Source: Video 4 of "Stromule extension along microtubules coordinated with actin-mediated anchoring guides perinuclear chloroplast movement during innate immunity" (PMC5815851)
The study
The authors use live confocal imaging of Nicotiana benthamiana leaf epidermal pavement cells to examine how stromules, the stroma-filled tubular extensions of chloroplasts, behave in relation to microtubules, actin filaments and the endoplasmic reticulum (ER), and what this means for chloroplast movement, including during immune responses.

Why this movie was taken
Earlier work reported that stromule and ER dynamics are correlated, so stromules, ER and microtubules were imaged together. Plants stably express NRIP1-Cerulean (cyan; chloroplast stroma, including stromules) and transiently express SP-Citrine-HDEL (magenta; ER) and TagRFP-MAP-CKL6 (yellow; microtubules). No drug or immune treatment is mentioned for this movie. High-resolution Airyscan confocal imaging, one merged panel. The file joins three consecutive time series; the printed clock reads zero in both the first and last frames, so it cannot be used for total elapsed time, and the frame interval is not stated. Scale bar 4.70 µm.

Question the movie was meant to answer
How do stromules, microtubules and the ER network change in position and shape relative to one another over time?

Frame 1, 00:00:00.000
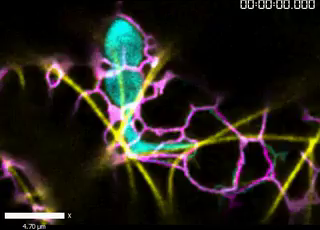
This is the thin cortical cytoplasm of a leaf pavement cell, where a chloroplast, ER and microtubules lie pressed together between vacuole and plasma membrane. NRIP1-Cerulean fills the stroma, so it shows both the plastid body and its stromule, a tube of envelope membrane that can extend, retract and branch. SP-Citrine-HDEL marks the ER lumen, and TagRFP-MAP-CKL6 marks microtubules. In plant cells generally, actin and myosin drive most ER remodelling, while cortical microtubules are steadier tracks and anchors; actin is unlabelled here.

The chloroplast has already extended a stromule several micrometres long. It leaves one pole of the body, bends sharply where microtubules converge, then tapers alongside a microtubule bundle, so that bundle probably guides or holds it. ER tubules wrap and cross the body, widen into small sheets at the stromule base, and form open polygons with three-way junctions beyond the tip. Faint Cerulean signal beside those distant tubules could be thin stroma or channel bleed-through.

Because all three structures meet at the bend, overlap alone cannot show which one shapes the stromule. The test is which it follows: if the ER rearranges while the stromule stays on its microtubule, microtubules are the better candidate; if both shift together, ER coupling or a shared motor remains possible.

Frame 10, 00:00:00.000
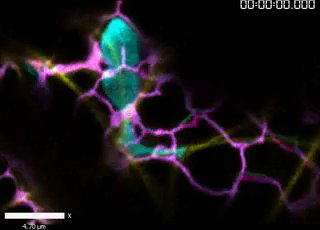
The ER beyond the stromule remodels while the stromule keeps its bent course along the microtubules, which favours microtubules as its scaffold. Tubules slide and fuse: the paired tubules past the tip merge into one, and a new tubule closes a polygon beside the chloroplast. That tubule is dim by the end but can still be followed, so the polygon has probably not reopened. An ER sheet also spreads toward the chloroplast waist, although focus shifts in the same step. In other plant cells, actin and myosin drive most such remodelling (PMC4033215).

The test is incomplete, because ER tubules around the chloroplast waist, stromule base and bend persist too, so local ER anchoring remains possible. The stromule tip draws back slightly, by roughly 1 µm, without leaving its track. MAP-CKL6 signal fades while the visible filaments keep their positions, so bleaching or focus drift is likelier than disassembly.

The faint Cerulean-channel traces beside distant tubules, which I had left open, are probably not stroma: they separate from the ER mainly where tubules move, as expected from Citrine bleed-through if the channels were scanned in sequence.

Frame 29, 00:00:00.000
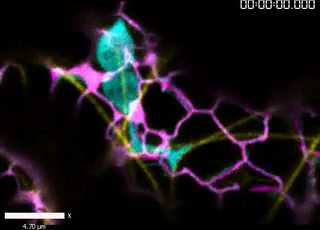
The stromule reshapes its tip into a fork while its bend stays at the microtubule crossing. The tapered end first swells on one side, then widens into a triangle: one point stays on the original microtubule bundle, while the other reaches roughly 1 µm along a second, fainter microtubule. Two tracks probably hold or pull the envelope at separate points, as at the start of a branch.

The ER is not independent here: a tubule shifts with the new point and stays attached to it, so ER coupling could also pull it. Meanwhile the stromule narrows behind the fork, nearly below detection, and faint stroma then links it again, so I would not call this severing.

Elsewhere, ER tubules rebuild polygons and a sheet beside the chloroplast waist enlarges. The chloroplast's opposite pole becomes pointed, perhaps under local pulling. MAP-CKL6 signal recovers on the same filaments, but only to about half its starting level, so focus drift explains the earlier dip while bleaching may explain the lasting loss.

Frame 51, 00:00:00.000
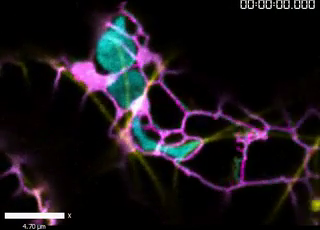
The stromule draws in one branch of its fork and lengthens the other. The point on the fainter microtubule shrinks back to a rounded shoulder, although that filament remains faintly visible, so losing the track probably did not cause the retraction. The arm on the original bundle advances about 1 µm and then stalls, still aligned with it. Contact with a microtubule alone therefore does not preserve a branch.

The bend no longer stays put: it slides about 1 µm away from the microtubule crossing toward the tip, and the proximal arm becomes a smooth arc. The crossing is therefore not a permanent anchor.

The ER moves in step. A tubule loops around the surviving arm before it advances, then travels outward with the tip, while the junction below draws in as the side point shrinks. Together these favour local ER-stromule coupling, weakening my earlier picture of independent ER remodelling, but cannot show which pulls. Stroma stays pinched where ER crosses the stromule.

The chloroplast's pointed pole becomes a small knob bordered by an ER tubule, possibly a constriction. Farther away, polygons merge and enlarge, probably through actin-myosin activity, while the main microtubules keep their layout.

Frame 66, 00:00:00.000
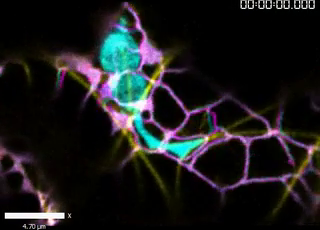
The stromule's distal part becomes a taut triangle. The rounded shoulder sharpens again where the second, fainter microtubule meets it, without reaching farther along that filament, while the tip holds within about 0.5 µm on the main bundle. A contact at the shoulder may have persisted or been remade. The straightened edges suggest tension between these two points and the ER crossing behind them.

The ER now gives a mixed answer. One tubule still hugs the stromule's outer edge, but another appears beside it and bows outward into a new polygon without drawing stroma along. Coupling therefore looks confined to particular contacts. Farther out, a connecting tubule becomes a pair and then single again, while the microtubules barely move.

On the chloroplast, a tubule leaves the larger lobe and another briefly crosses the smaller one, which rounds up as the neighbouring ER sheet shrinks, perhaps because local constraint eases. Cerulean brightens by about a third in one step, in body and stromule alike, and MAP-CKL6 brightens with it while shapes hardly change; this is probably the start of the second time series, not new stroma protein.

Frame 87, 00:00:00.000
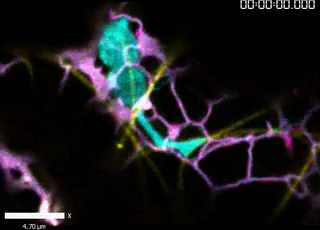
The stromule releases its side point and then remakes it in nearly the same place. The shoulder vanishes within a single image step, pulling in by about 0.9 µm and leaving the distal arm a straight tube, then swells back into a triangle facing the second microtubule, while the tip stays on the main bundle. That second filament remains visible throughout, so contact there is probably reversible and the site reusable.

The ER tubule beneath does not let go in the same step. It hardly moves as the stroma snaps away, then relaxes toward the stromule by about 0.5 µm, and the two move back out together. The sudden recoil suggests the stromule was under tension, and the later close fit shows that ER contact can be lost and remade, though which structure pulls remains unclear. Nearby, a small ER polygon forms above the tip and closes, and a distant polygon opens as its connecting tubule disappears.

The stromule's proximal arm straightens, also suggesting tension. The chloroplast's knob broadens back into its larger lobe as the bordering ER tubule moves off it, supporting a reversible constriction, while another tubule loops over that lobe near the waist.

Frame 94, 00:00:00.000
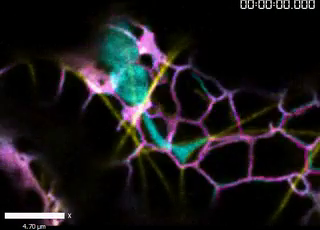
The stromule and the ER are drawn together toward the second microtubule. The stromule's side point sharpens and moves out by roughly 0.5 µm, and the ER tubule beneath it kinks into a matching V where that filament meets them. The kink persists while the tip stays on the main bundle, so this is probably a three-way contact under tension. The close fit makes ER-stromule coupling at this point more likely, but still cannot show whether a microtubule motor, the ER or unlabelled actin does the pulling.

Beside the chloroplast, ER sheets draw back from the smaller lobe, leaving a tubule along its edge, and the small sheet near the stromule's proximal arm narrows. Farther out, a new tubule divides the open network into polygons. The microtubules keep their course throughout.

The larger lobe blurs as cortical filaments sharpen, so focus drift could explain its dimming and the loss of the ER loop at the waist.

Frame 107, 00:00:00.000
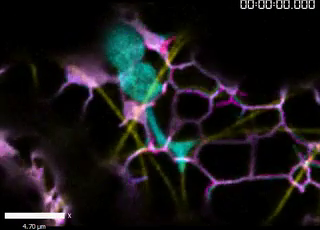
The stromule keeps its side point on the second microtubule when the ER there lets go, the clearest separation of the two so far. For most of the interval the point and the ER's V move out together along that filament by roughly 0.5 µm. The ER tubule then springs back about 1 µm, most of it in one image step, to a nearly flat course, while the stroma stays out, crosses it and creeps about 0.2 µm farther, narrow and aligned with the filament. The ER is therefore not needed to hold the point out. Microtubule attachment is the better explanation, perhaps with a motor, though unlabelled actin remains possible. The V was probably ER under tension that then slipped or detached.

As the side point grows, the arm on the main bundle shortens by about 1 µm, starting before the ER springs back, perhaps because the branches share limited envelope membrane.

The chloroplast body shifts roughly 0.6 µm, its smaller lobe sliding beneath or over the bundle, while the neighbouring ER sheet withdraws. ER polygons form beside that lobe and merge, and the paired strands past the tip become one. The microtubules scarcely move.

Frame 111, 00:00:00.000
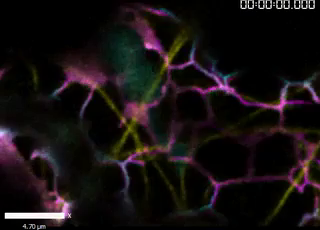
The stromule keeps its side point along the second microtubule, with the ER lying flat across it, while the ER elsewhere keeps remodelling. The side point barely moves at first, and the corner on the main bundle draws in only slightly. Meanwhile an ER tubule beside the proximal arm peels away from the stroma, and a small ER ring forms at a nearby junction. This again suggests local, detachable ER contacts.

In the last image the stroma dims suddenly in body and stromule, its lobes and edges blurring, while cortical microtubules stay sharp in place and ER brightens toward the edges of the field. A change of focus is likelier than stroma loss. Most of the central ER network is still there but faint, so its apparent reorganisation is partly this change, although the ring seems to have closed to a node.

The dim stromule still shows its side point, a narrow wedge projecting beyond the ER along the second microtubule. Its corner on the main bundle is blunter, perhaps still retracting, though the weak signal makes that uncertain.

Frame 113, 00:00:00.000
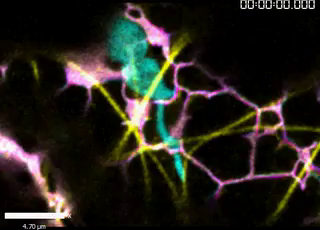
The stromule has switched tracks: its whole distal arm now runs along the second microtubule, where the side point had been, and the arm on the main bundle is gone. NRIP1-Cerulean returns strongly in body and stromule together, and MAP-CKL6 more than doubles, so a new time series begins here and the earlier dimming was not stroma loss. From the chloroplast's two-lobed body the stromule crosses the main bundle with only a slight bend, then tapers to a tip on the second filament, roughly 0.6-0.8 µm beyond the earlier point. The side branch has therefore become the stromule's main arm, though the switch itself was not filmed.

The ER network is also different, while the main microtubules keep their courses. Polygons past the bend have merged into one large opening, and a small one has formed farther out. The ER still crosses the stromule's base and bend, so those two contacts have outlasted the surrounding network. The chloroplast's smaller lobe now bulges beside the base. Microtubule guidance with a few lasting ER contacts fits best, but the gap between series could exaggerate how quickly everything changed, and overlap alone does not prove tethering.

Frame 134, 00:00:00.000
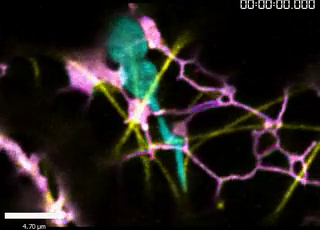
The chloroplast's shape at the stromule base gives way as the ER around it releases. At first the smaller lobe bulges sideways into an ER tubule looped beneath it. The loop's junction then opens quickly, leaving a nearly straight tubule from the stromule base to a distant junction. The bulge collapses in the same short step, and the stromule's proximal arm straightens. The ER was therefore probably holding or pulling that side of the envelope, although chloroplast recoil or unlabelled actin could have broken the link. Microtubules and nearby ER sheets stay in place, so a join between series is unlikely.

The ER crossing at the base persists but slips about 0.8 µm along the stromule, so I would now call that contact lasting but mobile, whereas the bend contact stays put. More gradually, the tip advances roughly 0.7 µm beside its microtubule, perhaps using envelope freed by the bulge's collapse. Farther out, a diagonal tubule divides an ER opening and the polygons are rebuilt while the microtubules barely move.

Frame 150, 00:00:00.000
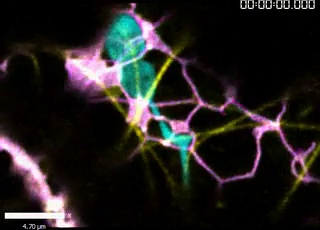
The ER re-routes around the stromule, yet the stromule keeps its path, so its bend does not depend on any one ER tubule. The straight tubule from the stromule base quickly joins the small sheet beside the bend, enclosing the proximal arm in an ER loop; near the end, another tubule restores the direct link. The base crossing persists throughout, supporting a lasting contact whose partners can be exchanged.

At the bend, stroma gradually spreads roughly 0.5 µm toward the converging microtubules, with ER curled around its edge. Microtubule attachment probably stabilises this point, though ER or unlabelled actin could be pulling. The tip shortens slightly, but its fading makes this uncertain.

An ER tubule also bridges the chloroplast's waist and stays as the two lobes look more distinct. It may settle into an existing constriction or help tighten it; overlap cannot show a division ring. Farther out, polygons collapse into single tubules, while the main microtubules hold position.

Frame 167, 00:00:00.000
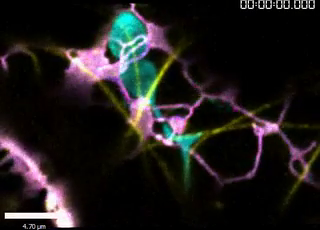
The stromule pushes out a side point along the main microtubule bundle after the ER releases its edge. The ER curled around the bend disappears early, and the blunt stroma there then sharpens into a triangle whose point advances roughly 0.4 µm, aligned with the filaments. Pulling by that ER rim cannot readily explain this, so a microtubule-based contact fits better; the lost rim may even have confined the stroma. Unlabelled actin remains possible, and an ER tubule still touches the triangle's lower edge. The arm on the second microtubule keeps its course but dims, so the stromule is again held out along two directions.

Nearby, the ER sheet beside the bend rounds up, while the tubule from the stromule base survives as its outer junction moves inward.

Over the chloroplast's larger lobe, ER tubules link into a closed loop, which new tubules then subdivide. The waist tubule's far end joins this loop and rises off the waist, yet the lobes remain distinct, weakening my suggestion that it tightens the constriction. The main microtubules hold position throughout.

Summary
The stromule behaves like a tense membrane tube held at a few points. Microtubules provide the lasting guides, and ER tubules make contacts that can be exchanged. The printed clock stays at zero, so I can give only order. Abrupt steps in signal place the joins between the three series just before frames 57 and 113.

In the first series, the stromule bends at a microtubule crossing and tapers along the main bundle. It then forks onto a second microtubule, and that side point shrinks while the bend slides off the crossing. In the second, the side point snaps in and is remade, then advances with a V-shaped ER tubule and stays out when the ER springs back. In the third, the whole distal arm lies along the second microtubule and the main-bundle arm is gone; later a new point extends along the main bundle. Over the movie the bend moved roughly 2 µm relative to the microtubules, toward where these two tracks meet. Meanwhile ER polygons were repeatedly rebuilt, probably by unlabelled actin-myosin, while microtubules kept their layout and drifted together by about 1.3 µm.

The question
The movie answers this partly. It shows clearly how positions and shapes change. Stromule points align with microtubules in all three series, switch tracks by the start of the third and occupy both at its end. The ER reorganises most, often without the stromule following. Some local contacts do move with it, notably the V at the side point and the loop that collapsed with the chloroplast bulge.

This favours microtubule guidance with local, detachable ER coupling. Other work also found local ER contacts that reshape part of a stromule while its tip stays out, although another stromule retracted when its ER link broke (PMC10726010). Here the side point stayed out after the ER left. In a companion drug movie of this paper (Video 5), chloroplasts have no stromules 14 min into the oryzalin series while a mock one still has one at 28 min, but only a few chloroplasts are shown. Overlap cannot prove attachment or show what pulls. Actin is unlabelled here, and the unknown frame interval and the joins prevent measuring rates.

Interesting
1. The stromule repeatedly reuses and swaps branch points where two microtubules meet. One branch often shortens as the other grows, which could mean limited envelope membrane is shared, although the first fork grew without shortening the main arm. I am moderately confident. Timed imaging of branch lengths with an envelope marker, with and without microtubule depolymerisation, would test this.

2. ER tubules cross the chloroplast's waist early on and later loop over its larger lobe. In yeast and mammalian cells, ER wraps mitochondria at constriction sites (PMC3654434), and something similar might shape plastids. My confidence is low, because the waist persisted after the ER lifted. Three-dimensional imaging with an FtsZ or ARC5/DRP5B marker would help distinguish division from passive indentation.

3. Recoil happens on both sides of the contact. Once the stroma snapped in by about 0.9 µm and the ER followed later; once the ER sprang back about 1 µm while the stroma stayed out. A bulge at the stromule base also collapsed as an ER loop opened. Contacts may carry force and then slip. I am moderately confident of tension, but not of tethering. Laser-cutting single ER tubules, with actin labelled, would test it.

